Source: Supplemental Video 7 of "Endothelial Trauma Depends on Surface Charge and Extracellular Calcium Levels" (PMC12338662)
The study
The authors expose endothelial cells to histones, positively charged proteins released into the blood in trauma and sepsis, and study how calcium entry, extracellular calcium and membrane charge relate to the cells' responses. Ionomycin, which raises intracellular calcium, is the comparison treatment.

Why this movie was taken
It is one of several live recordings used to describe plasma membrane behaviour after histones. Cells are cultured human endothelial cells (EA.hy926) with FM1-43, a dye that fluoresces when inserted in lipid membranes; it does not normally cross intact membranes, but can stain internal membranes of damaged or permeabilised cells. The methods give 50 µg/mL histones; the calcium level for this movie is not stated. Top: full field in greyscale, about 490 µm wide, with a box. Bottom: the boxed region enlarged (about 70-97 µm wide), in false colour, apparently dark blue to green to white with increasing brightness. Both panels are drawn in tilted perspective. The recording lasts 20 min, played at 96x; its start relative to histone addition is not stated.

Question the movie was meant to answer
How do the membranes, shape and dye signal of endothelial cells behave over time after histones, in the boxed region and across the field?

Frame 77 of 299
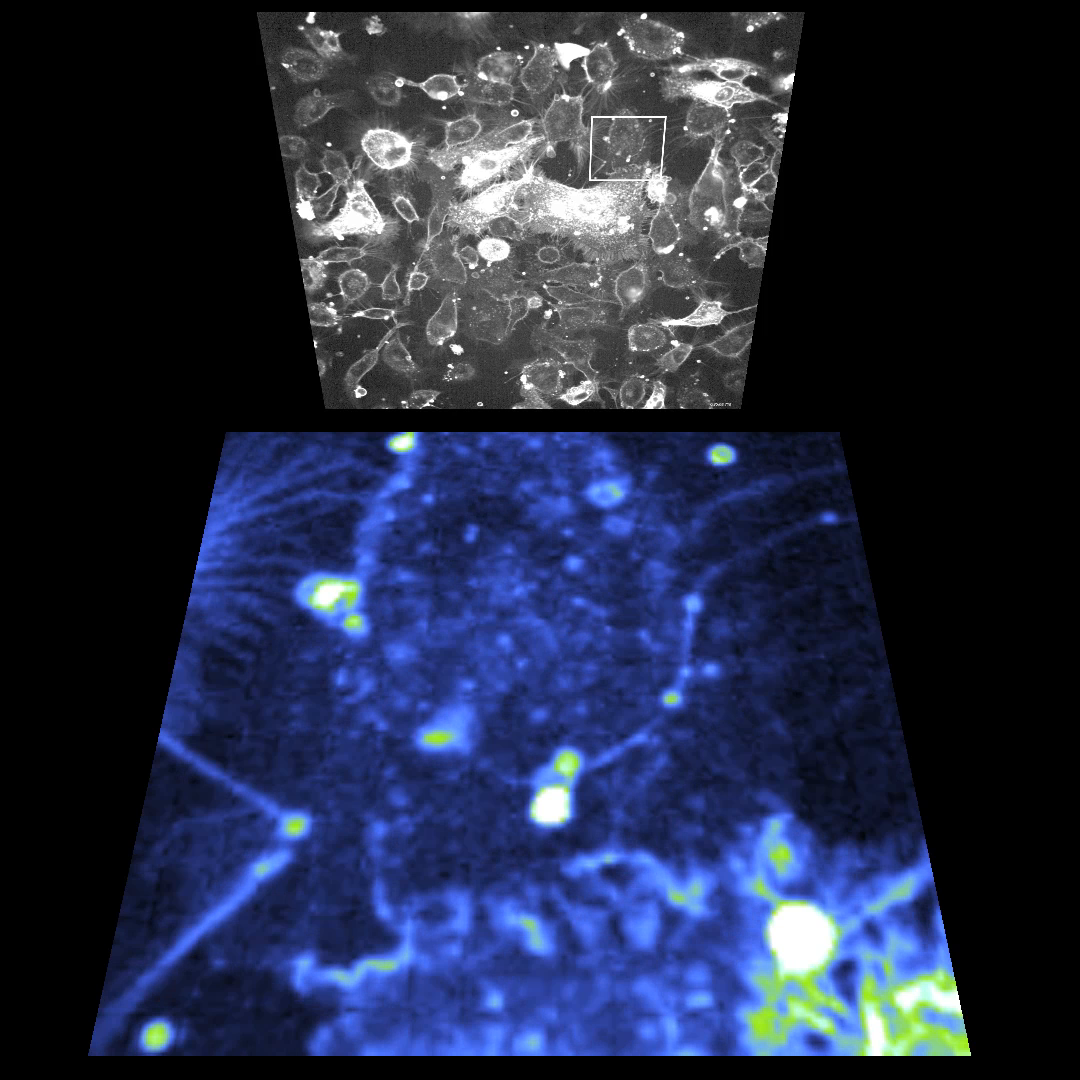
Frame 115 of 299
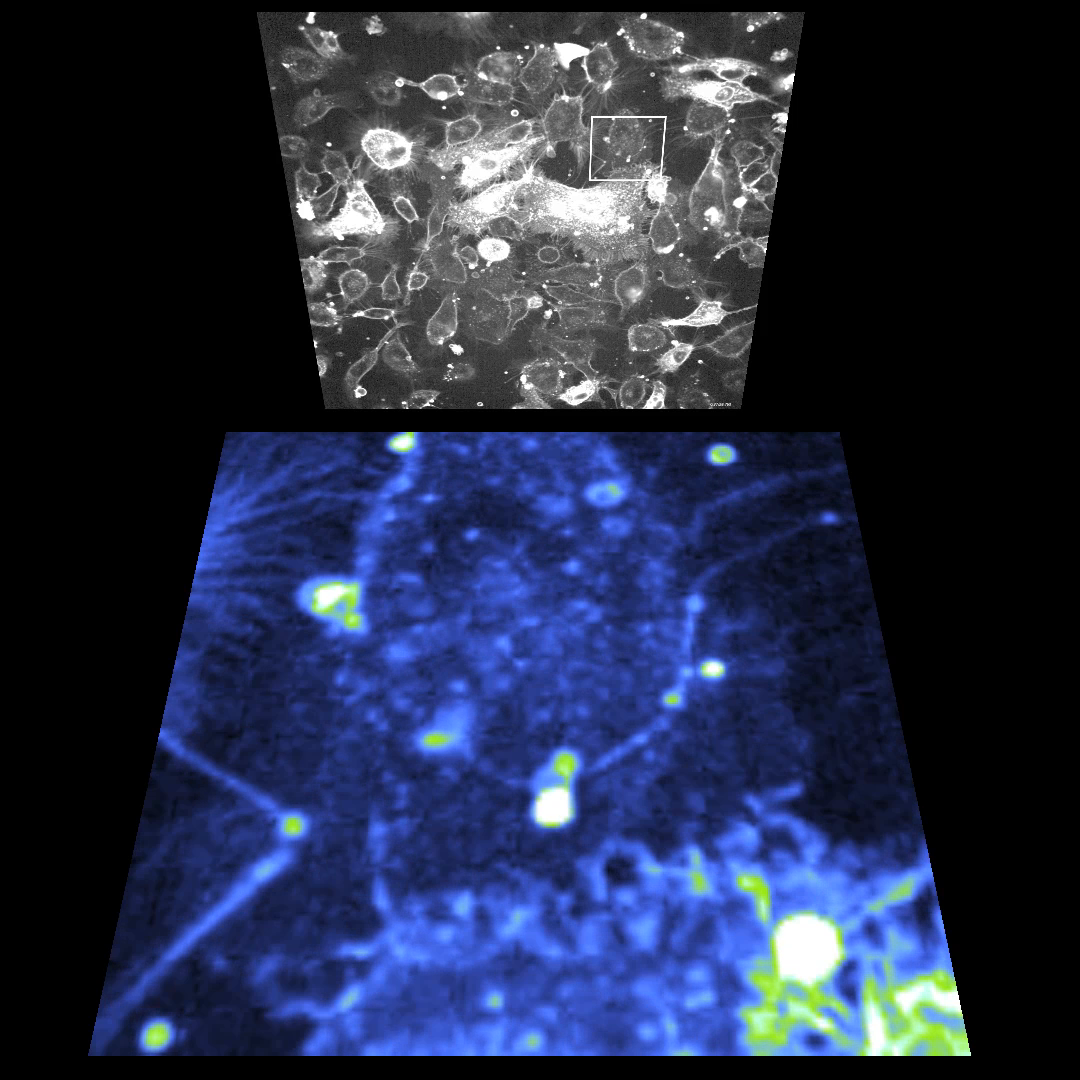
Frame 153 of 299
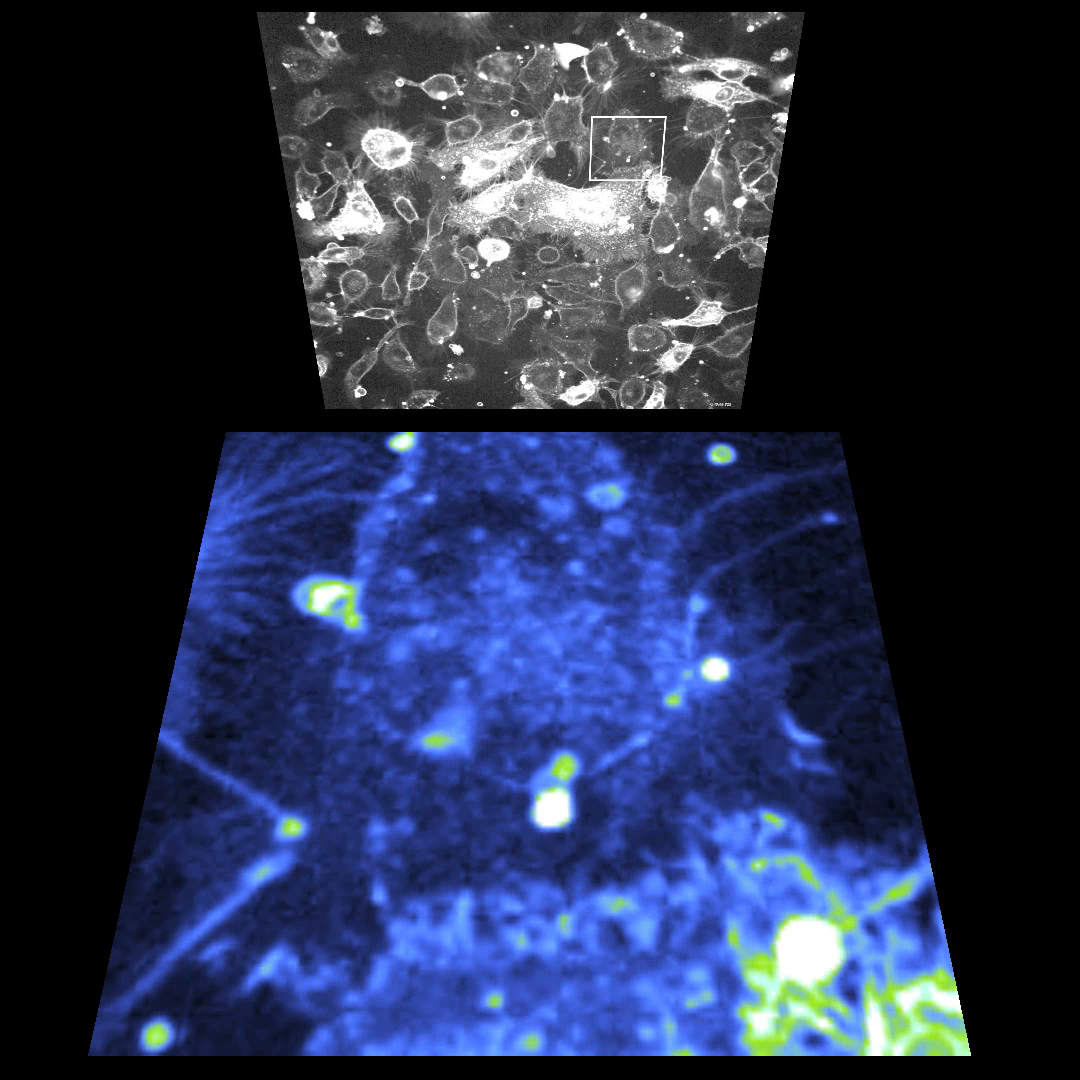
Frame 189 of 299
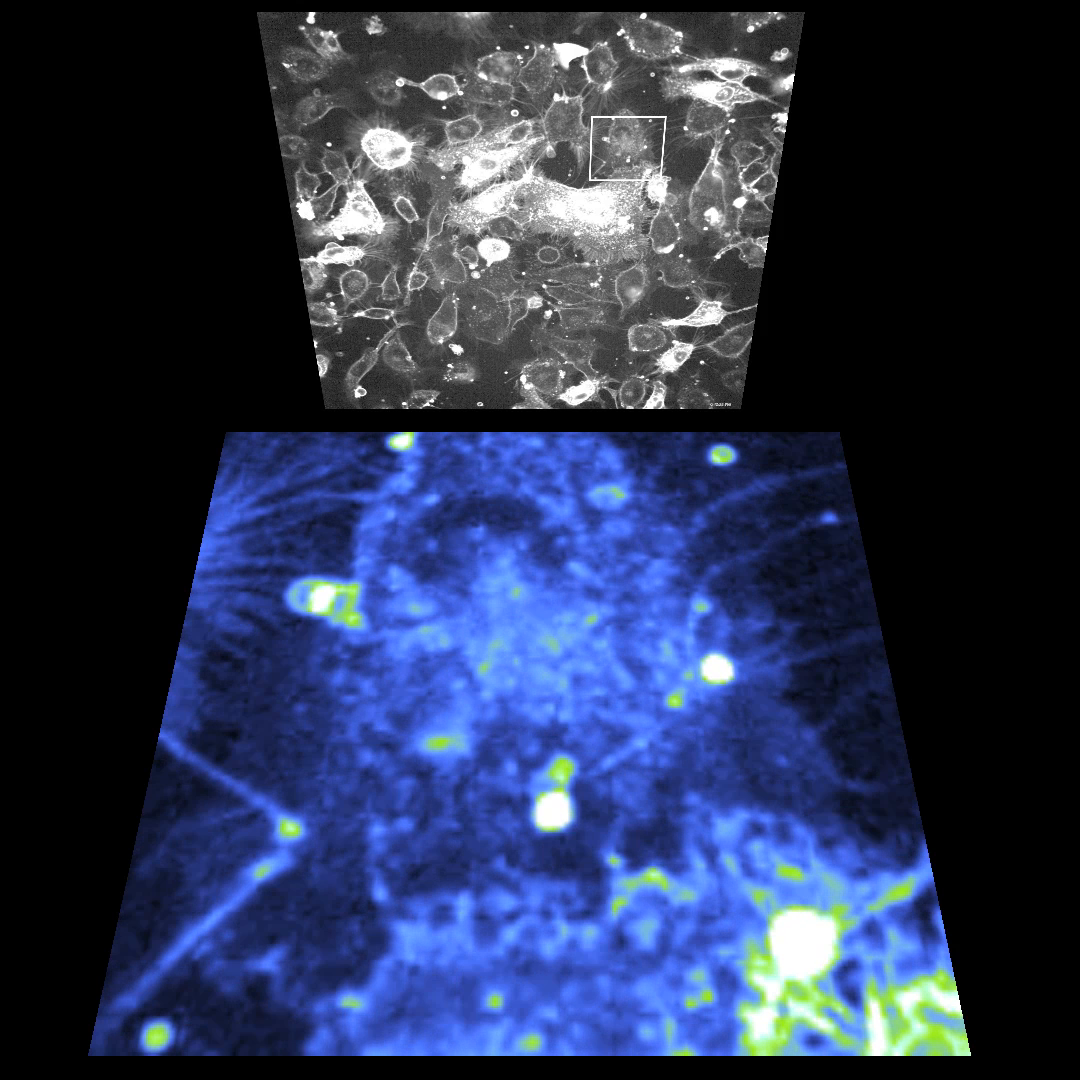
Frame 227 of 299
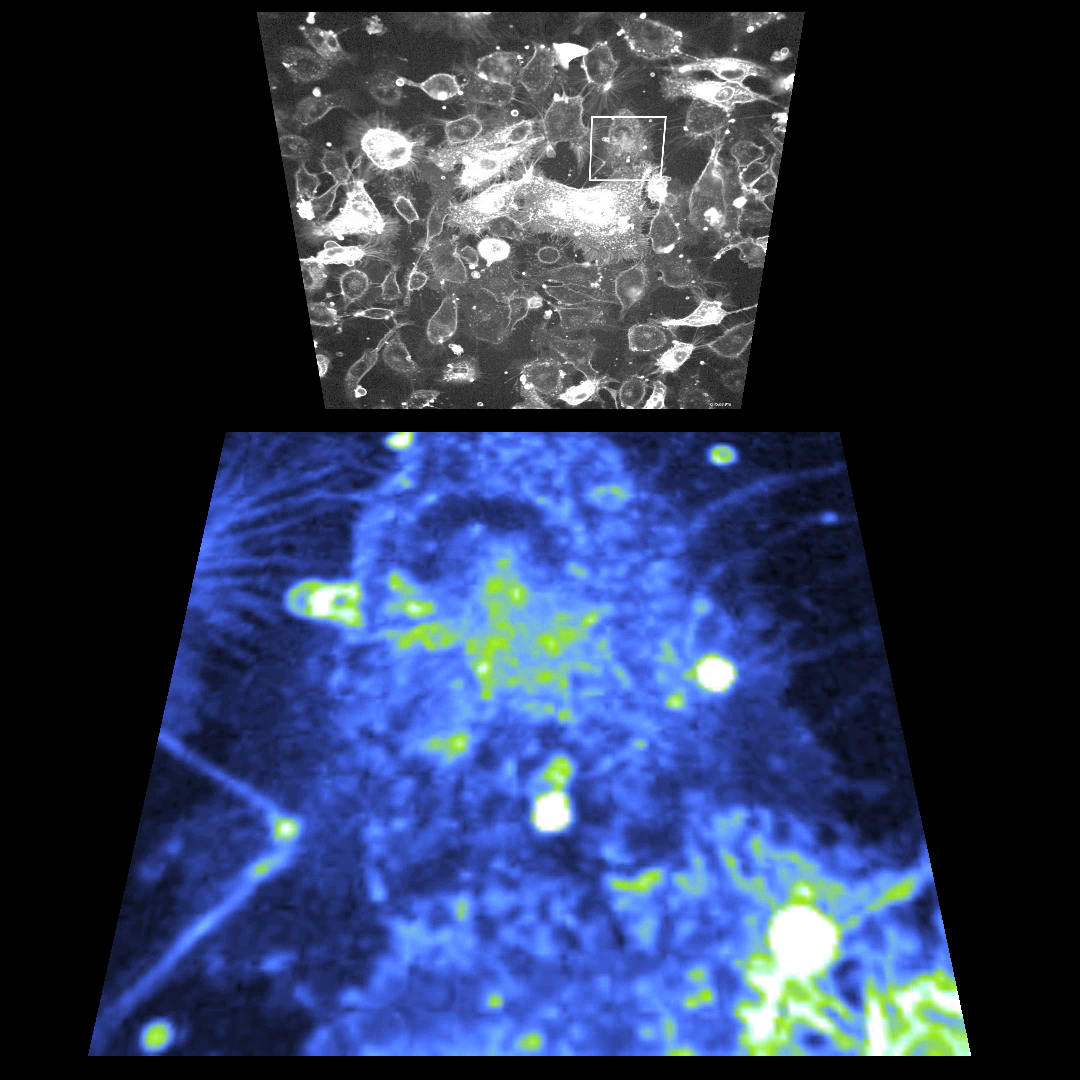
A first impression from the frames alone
A single anchored membrane sphere grows without retracting, starting minutes before its cell loads dye. Seen: a dim dot near frame 77 becomes saturated by about frames 103-115 and keeps enlarging to the end, staying round and in place. The bright sphere at the thread's other end hardly changes size, so general brightening or focus drift is a poor explanation. The boxed cell's perinuclear staining rises only from about frames 130-150. Known: ordinary blebs usually expand and retract within a minute or two as the cortex re-forms. Inference: a 13-15 min one-way swelling looks more like a persistent osmotic bleb or a sequestered damaged patch, and could mark where the barrier first fails. A docked vesicle or fusing debris remains possible, and saturation makes late size less certain.

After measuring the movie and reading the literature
A spot swells at a cell's dye-entry side
In one histone-treated endothelial cell, a faint spot at the edge suddenly brightens and swells into a ball that does not shrink back, about a minute before membrane dye begins to build up inside the cell from that side.

What cannot be settled comes first. No z-stack, cytosolic dye or repair marker exists here, so continuity of the ball with the cell, its osmotic cause and any role in barrier failure are untested. The test of whether dye starts at the ball or along that whole flank was run and did not separate them: a nearby lamella predicts dye timing as well as the ball does (0.70 against 0.71), and slightly better far away.

What is seen is solid. A thin cell exposed to histones has a faint dot beside a beaded thread from the first frames. At 5.1 min it brightens abruptly in place. Until about frame 120 it behaves like a brightening near-point, so early growth may be display only. Afterwards its radius rises from about 8 to 24 px while its edge stays equally wide, which blooming cannot give. It levels off near 17 min, about 5-6 um across by my scale, and never retracts. A sphere at the thread's end keeps its width.

The ball leads the first faint perinuclear dye by about one minute and strong staining by about four. Dye is early on that flank and late on the far side, although fixed-threshold maps blur this order.

Among four cells followed through staining in this one field, three had a bright edge spot first: the boxed cell (56 s), the Video 9 cell (12 s) and cell A (16 s to the first cytoplasmic patch). The fourth stained without one. A ring-shaped body filled while its adjoining cell stayed unstained for over seven minutes. These cells were picked by eye; slow swelling was measured in one. In one ionomycin cell the bleb came after staining began.

My reading, at about even odds, is a persistent bleb or protrusion on the flank where dye enters. A self-swelling vesicle or thread bead, or a bystander on a leaky lamella, remains possible.

The authors already describe hot spots that spread, vesicle contact that seems to start them, and dye confined to protrusions; Figures 2, 3 and 4 do not time such a sphere. Non-retracting blebs with permeabilisation are known from another membrane-damaging protein, and blebbing can be separated from permeabilisation. What is left is the order and size curve in a few cells: a new, small case of a known kind.

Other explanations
1) Docked vesicle, debris or thread bead that becomes permeable and swells by itself (about 25%). For: beaded thread beside it; the ring-shaped body fills alone; the authors report vesicle contact that seems to start spreading. Against: no lateral arrival; fixed position; spurt coincides with the cell's staining.
2) Dye enters along the whole flank or lamella and the sphere is only a bystander on that side (about 20%). For: the lamella predicts timing equally well, slightly better far away; it spreads and brightens early. Against: only the sharp, earlier onset of the sphere.
3) Blooming or focus drift (about 3%). For: saturation, point-like start. Against: steady edge width as radius triples; thread-end width constant.
4) Ordinary transient bleb (about 2%). Against: no retraction in about 15 min.

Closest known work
PMC12338662 (source, opened in passages): reports hot-spot entry that spreads, entry confined to protrusions, and blebs. Left as new: the tracked sphere, its size curve and the order and lead times in 3 of 4 cells.
PMC9592583 (opened in passages): a membrane-permeabilising protein gives HEp-2 cells large blebs that did not retract over 90 min, with Sytox Green entering at once; the authors suggest inflow inflates membrane. Same: persistent blebs with permeabilisation, so non-retraction is already known. Differs: other agent, cell and dye; the passages read give no single edge bleb preceding dye from one side.
PMC8293990 (opened in passages): swelling, osmotic pressure and blebbing in pyroptotic astrocytes; stabilising the cytoskeleton cut blebbing but not permeabilisation, so the two can be separated, a caution against a causal reading here.
Seen as search openings only: PMC7817837, PMC4302650, PMC11398502.

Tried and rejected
Blurred-disc fit: radius and amplitude trade off under clipping, so edge widths and ray radii were used. Automatic areas of the left, thread-end and lower-right spheres were contaminated by merging membrane or an adjoining bead. A fixed +5-unit onset map correlates only 0.29 with distance from the sphere and puts the origin nearer the cell centre; this goes against the sphere, though it favours brighter pixels. Fixed +2-unit ring onsets are also not monotonic far away (7.5 then 6.9, 6.7, 6.1 min). 'Dye spreads from the sphere' was therefore dropped in favour of 'from that side'. Lower Video 9 bleb: no usable onset. In Video 6 perinuclear signal climbs from the first frame and the bleb rim rises mainly after about f180: one cell, so no general contrast with ionomycin is claimed.

